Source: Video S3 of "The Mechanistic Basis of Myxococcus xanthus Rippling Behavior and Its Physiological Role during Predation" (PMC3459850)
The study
The authors combine agent-based computer simulations with time-lapse microscopy to study how the movements of individual M. xanthus cells relate to the organisation of the whole population while it preys on other bacteria. Drops of M. xanthus and of Escherichia coli prey (strain AB2497) are placed close together on half-strength CTT nutrient agar (1.5% agar) and imaged at 28-30 °C on an inverted microscope.

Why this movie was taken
To follow the population over the prey and compare its timing with the simulations. The movie starts when M. xanthus fully cover the prey in the field of view. It is a single grey-scale panel, differential interference contrast (DIC) channel only, with no fluorescent marker shown; the paper uses DIC to follow changes in cell density. The cells are wild-type DK1622, probably with about 0.5% GFP-expressing cells mixed in, not visible as such here. About 150 frames, one every 2 min, for about 5 h; the printed clock runs from 02:15:37 to about 07:16:30. Scale bar 50 µm.

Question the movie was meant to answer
Does the spatial arrangement of the M. xanthus population change once the prey is covered, and if so how, where and when?

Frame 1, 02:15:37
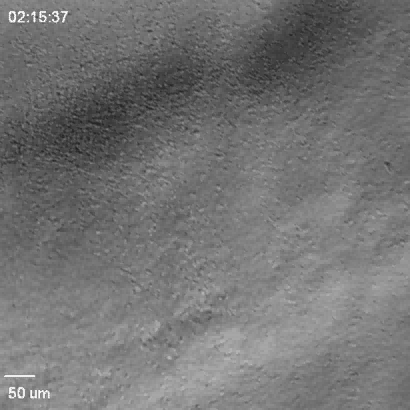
A layer of Myxococcus xanthus is spread over a lawn of E. coli, and predator and prey share the same agar surface. M. xanthus cells are flexible rods, several micrometres long, that glide along their long axis using focal-adhesion motors (A-motility) and retracting type IV pili (S-motility). They reverse every several minutes as the Frz and MglA/MglB system swaps their poles. From other work, they kill prey largely on contact and digest it with secreted enzymes, and cell-cell contact can change when they reverse. Because dense rods align and collide, such local rules could reorganise the whole population. The experiment asks whether covering the prey triggers that, and where and when.

At this point the prey is covered, but the population shows no regular spatial pattern. The layer has a fine, irregular grain nearly everywhere, with short streaks in the close-up suggesting some local alignment of cells or small groups. A broad, diffuse diagonal band, roughly 100 µm across, and fainter shading elsewhere probably reflect uneven thickness of the predator-prey layer. DIC shading follows slopes, so darkness alone does not mean more cells. Predator and prey cannot be told apart here, and one frame cannot show movement or lysis.

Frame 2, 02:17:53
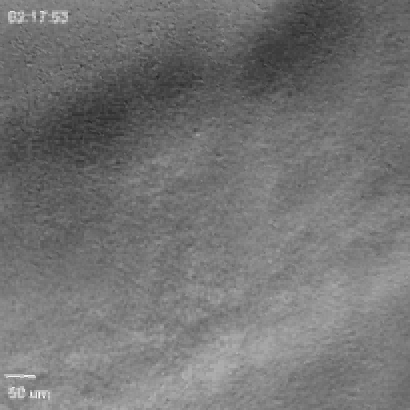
The predator layer shows no large-scale reorganisation over these two minutes, but its fine parts are not all equally still. The broad diagonal band and the fainter shading beside it keep their place to within a few micrometres. On the far side of the band the fine specks stay where they were, while on the near side, between the band and the paler zone, most of the fine grain has been replaced. Part of that loss is video compression, since the printed clock blurs too, but compression alone would not spare one side. Probably the cells on the near side are gliding, whereas beyond the band the surface holds mostly prey or few moving predators. The band may then be the sloping edge of the thick, motile layer.

In other work, M. xanthus glides at a few micrometres per minute, so a cell would advance only one or two body lengths between frames, enough to renew the grain without shifting density across the band. The population still has no regular spacing or repeated crests.

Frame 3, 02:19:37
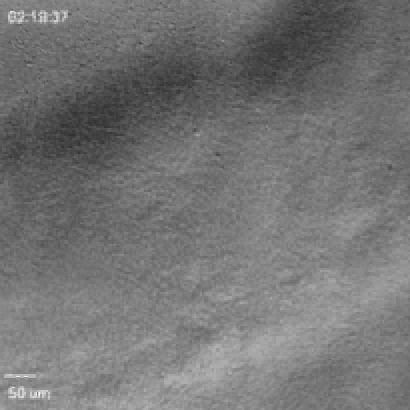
The predator layer still shows no population-scale reorganisation four minutes into the movie. The broad diagonal band and the paler zone on its far side keep their places, so any exchange of cells between neighbouring regions has been too small or too balanced to shift the layer's thickness visibly.

Change is confined to the fine texture. Short streaks, a few tens of micrometres long, look a little sharper between the band and the paler zone, and many run roughly parallel to the band. A streak that long would span several M. xanthus cells, so it could be a small group of aligned rods gliding along a shared axis, with neighbours steering each other by contact. However, the streaks do not match one-to-one with those two minutes earlier, and the change is close to compression flicker, so I would not call this growing alignment yet. No repeated spacing or travelling crest is visible.

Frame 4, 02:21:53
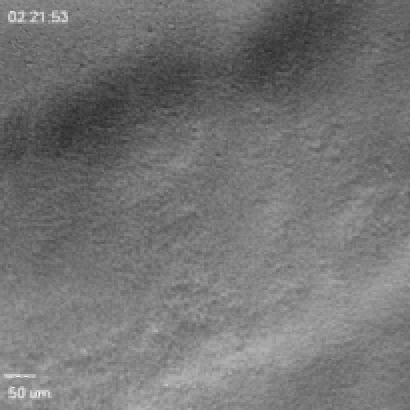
The predator layer still holds its large-scale arrangement six minutes in. The broad diagonal band and the paler zone beyond it stay in place, so there is still no sign of net cell transport across that distance.

The fine texture between them has changed again. Individual streaks and small mottled patches cannot be matched to those two minutes earlier, but many streaks still run roughly parallel to the band. If this is real, small groups of M. xanthus may be rearranging while keeping a common axis, as expected when rods glide lengthwise, reverse and align by contact. That gives slightly more support to local alignment than the last frame alone, but only weakly, because DIC accentuates edges in some orientations and compression also alters this grain.

The streaks have no regular spacing and form no continuous crests, so the layer shows no evidence yet of coordinated, population-wide movement.

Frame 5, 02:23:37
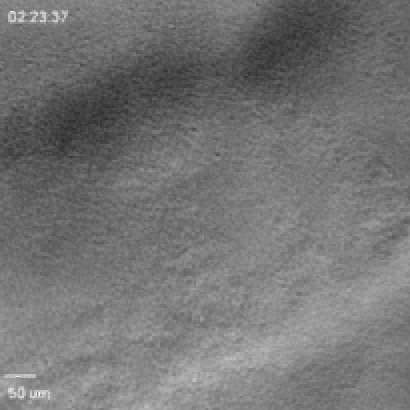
The predator layer has no population-wide pattern after eight minutes, but next to the paler zone it may already be moving rhythmically. There the streaks and patches looked rearranged midway, and they now partly resemble their arrangement at the start. In the smoother ground nearer the band no such return is clear. One cycle is thin evidence, but an exchange of cells that came back after about eight minutes would match the roughly 8 min mean reversal period used for M. xanthus in other work (PMC4550276). Small groups of aligned cells could be gliding out and back together, with contacts between opposing groups helping to time their reversals. DIC cannot show individual reversals here.

The diagonal band has crept some 5-10 µm away from the paler zone, while the specks beyond it hold their positions, so this is not stage drift. The edge of the moving layer is probably advancing at about 1 µm per minute, much more slowly than single cells glide. The lack of evenly spaced crests shows that any coordination is still local.

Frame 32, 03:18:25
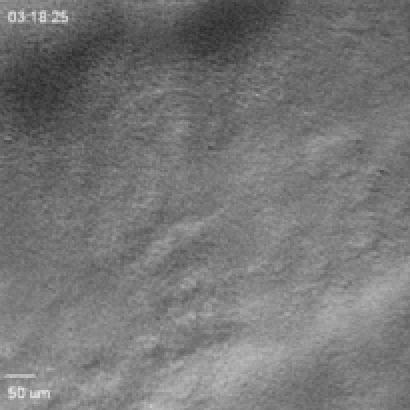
The predator layer has begun to ripple locally over the past 55 minutes. Between the diagonal band and the paler zone, fine grain has given way to coarser ridges, the clearest a few tens of micrometres to about 100 µm long, many roughly parallel to the band and about 70-80 µm apart. They mark local build-ups of M. xanthus that come and go rhythmically, returning after about eight to nine minutes while the surrounding shading stays put, so they are not static mounds. Along part of the area near the paler zone, successive crests drift toward the band at about 9 µm per minute; elsewhere movements in both directions mix.

In other work, contact between opposing groups that triggers reversals produces such waves (PMC4880591). The crests are still short, weak and uneven, so coordination is local.

The broad band has moved some 75-95 µm away from the paler zone, a little over 1 µm per minute, while the specks ahead of it held still until it reached them. As it passes, static specks give way to constantly renewed grain. The edge of the thicker, motile layer is therefore probably advancing over surface where little moved before.

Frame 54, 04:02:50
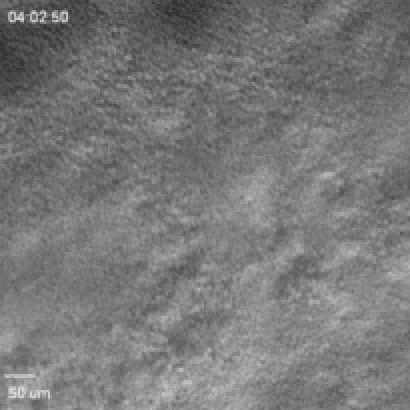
Local rippling has spread through much of the predator layer, but it is still not a single coherent wave train. Three-quarters of an hour ago the clearest ridges lay mainly near the paler zone. Now short ridges and patches, tens of micrometres across, occupy much of the field and also break up the paler zone's smooth outline. They change within two minutes and tend to return after about ten to eleven, so they are probably rhythmic build-ups that M. xanthus cells pass through. The rhythm is looser and slower than before, and crest directions differ between areas, as if neighbouring groups coordinate their reversals locally without a shared phase. In other work, prey macromolecules such as peptidoglycan promote rippling (PMC4880591), so lysed E. coli could be driving the spread, though lysis is not visible here.

Nearer the band, finer wrinkles roughly 15-25 µm apart have appeared, many running across the ridge direction. They may be small aligned groups rather than density waves, with DIC exaggerating some edges. The band has moved another 40-80 µm, so the edge of the motile layer keeps advancing.

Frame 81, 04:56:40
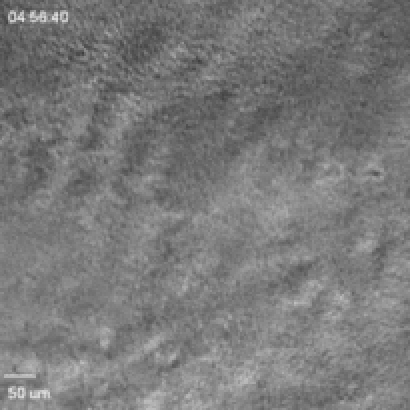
The predator layer has begun true rippling on the ground the band has crossed. Where fine wrinkles dominated 54 minutes ago, several roughly parallel ridges now lie side by side, many 100 µm or more long and some 70-80 µm apart. Since about 04:40, successive crests in the main group have followed one another toward the band, returning every eight to nine minutes, which gives about 9 µm per minute. Beside them the directions are mixed. Waves travelling at about this speed mean that build-ups of M. xanthus pass over a given spot in turn, while the broad shading stays put. Shorter ridges persist on the far side of the field, with a smoother zone between, so order is still regional.

The fine wrinkles still cross the ridges steeply. In known ripples, cells align along the direction of wave travel, across the crests, so this geometry supports the idea that the wrinkles are aligned groups. Probably, aligned cells meet head-on more often, and contact-triggered reversals then bring neighbours into step. The band has almost left the field, still moving ahead of the new ripples.

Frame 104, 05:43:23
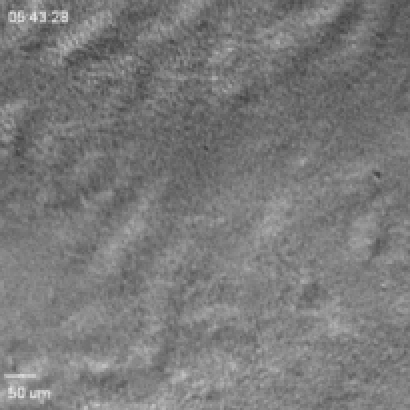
The M. xanthus layer is now rippling strongly on the ground the band has crossed. Where ridges were shorter 47 minutes ago, long, roughly parallel crests stand side by side, some well over 100 µm long and spaced about 85 µm apart. Fine wrinkles still cross them steeply, fitting cells aligned along the direction of wave travel.

The crests return after about nine minutes, close to typical reversal times in other work, while a fixed speck stays put, ruling out stage drift. In the main group most waves travel the way the band went, away from the smooth zone, at nearly 10 µm per minute. At the far end of the train the dominant waves run the opposite way. Both directions are present in most places, though unequal, so opposing groups are passing through one another. In other work, such groups reverse each other on contact, so crests travel or oscillate without net cell transport (PMC4880591); that is probably the case here, but single cells are not resolved.

Order remains regional: a smooth zone borders the train, and ridges beyond it are broader, weaker and less regular. Differences in cell density, alignment or remaining prey could explain this, but DIC cannot separate them.

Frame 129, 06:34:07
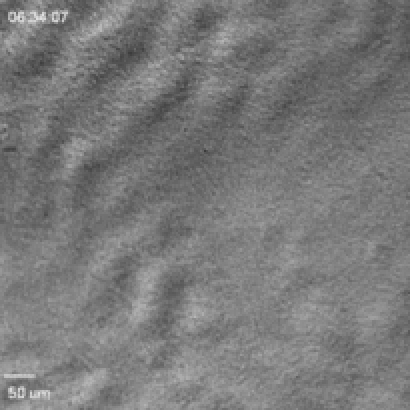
The rippling M. xanthus population has strengthened and changed the way it oscillates. Crests about 90 µm apart now reach farther along the flank of the original train, where they were weaker and less continuous 51 minutes ago. The fine wrinkles crossing them share one direction over a wider area, fitting more cells aligned along the direction of wave travel. Alignment and rippling probably reinforce each other: aligned groups meet head-on, contact adjusts reversals, and neighbours fall into step.

The rhythm is just under nine minutes, and spacing over period gives about 10 µm per minute. Earlier most waves in the main train ran the way the band had gone. From about 06:00 equally strong opposing waves joined them at the train's outer end, so the crests there flash on and off in place, with still lines between, and contrast falls by about half twice per cycle. That is a standing pattern, expected if opposing groups reflect where they meet. On the side nearer the smooth zone, waves running back toward that zone now dominate. Single cells and their reversals are not resolved.

Order remains regional. Beyond the smooth zone, a short group of crests fades and returns about every nine to ten minutes, and elsewhere ridges stay faint, perhaps because density, alignment or remaining prey differs there.

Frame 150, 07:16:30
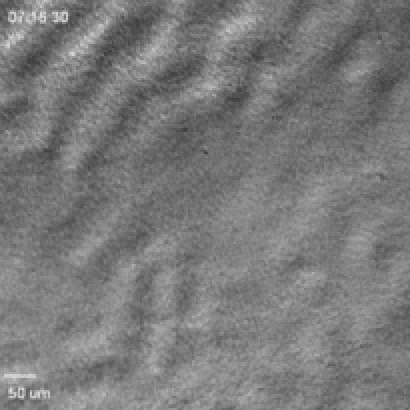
The M. xanthus population keeps rippling to the end of the movie, and the main wave train has levelled off. Its crests, roughly 90 µm apart, look sharper than 42 minutes ago mainly because this moment catches a strong phase; averaged over the cycle their contrast has changed little. Growth is now at the edges: crests along the flanks and in the short group beyond the smooth zone have strengthened modestly.

The rhythm holds at just under nine minutes. At the outer end of the train two opposing waves remain about equally strong, so the crests pulse in place and break into shorter, weaker pieces between pulses. Nearer the smooth zone, waves running toward it still dominate. That mixture fits aligned groups that reverse each other on contact, though no reversals are resolved.

Beyond the smooth zone, the short group recurs as several crests, steeper than the main train's and with a slightly slower rhythm, suggesting a second domain with its own cell alignment. The zone itself stays nearly unpatterned, perhaps through lower density or weaker alignment. Covering the prey was thus followed by ordered rippling, built over hours and region by region, though this movie alone cannot show that prey caused it.

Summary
Myxococcus xanthus preys on E. coli while gliding over the same surface. Its flexible rods align by contact and periodically swap poles to reverse. In other work, reversals triggered when opposing groups collide synchronise neighbours into ripples, so density crests recur with little net cell transport (PMC4880591). That is the likely mechanism here, though neither single cells nor reversals are resolved.

From 02:15 to 02:24 the layer had no regular pattern, although patches near the paler zone may already have pulsed with an eight to nine minute rhythm. By 03:18 these had grown into short, rhythmic ridges, and by 04:02 they occupied much of the field. Meanwhile a broad band, probably the sloping edge of the thick motile layer, moved steadily away at 1-2 µm per minute, and static specks ahead of it gave way to constantly renewed grain. From about 04:40 parallel crests travelled across the ground it had crossed, about 9 µm per minute toward the band. By 05:43 crests well over 100 µm long recurred about every nine minutes. By 06:34 opposing waves made the outer end of the train pulse in place, and after that the main train levelled off at about 90 µm spacing while its flanks still grew. A smooth zone separated it from weaker, less regular ridges.

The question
Yes. After covering the prey, the M. xanthus population changed from an irregular layer, with at most weak local pulsing, to ordered, periodic ripples. Visible ridges appeared between 02:24 and 03:18 near the paler zone, and an ordered wave train developed between about 04:40 and 05:43 on the ground the band had crossed. It strengthened until about 06:30 and then persisted, remaining regional. Comparing 02:15:37, 03:18:25, 05:43:23 and 07:16:30 shows the pattern, and kymographs along the wave direction show its rhythm and direction.

The movie clearly answers whether, where and when, for this field. It answers how only partly: it shows travelling and standing crests, but not cell reversals, prey lysis or a prey-free control. In a companion movie of the same study, crests recur rhythmically over prey while the layer beyond the prey edge shows only weak, irregular change, which supports a role for prey.

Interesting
1. The waves change type while the rhythm settles near 8.7 minutes. In the main train they first run mostly one way, toward the band; from about 06:00 the outer end becomes a standing pattern with still lines, and the inner side runs the other way. Opposing groups may need time to build up until they reflect each other equally. I am confident of the period, the directions and the standing pattern, less so of the cause. Faster imaging, tracking of sparse GFP cells and frz mutants would test it.

2. Strong rippling follows the passage of the band by roughly an hour and a half at two places. The band's advance is a little slower than that of the swarm edge over prey in a companion movie, about 2.5 µm per minute. Prey digestion or rising predator density behind the edge may permit rippling, but this is only a correlation. Labelled prey, thickness measurements and varied prey density would test it.

3. The smooth zone stays nearly unpatterned between wave regions with differently oriented crests. It could be a boundary between alignment domains, or have too few cells to ripple. The zone is clear, its cause a guess. Mapping cell orientation and density with dual-labelled strains would separate these.

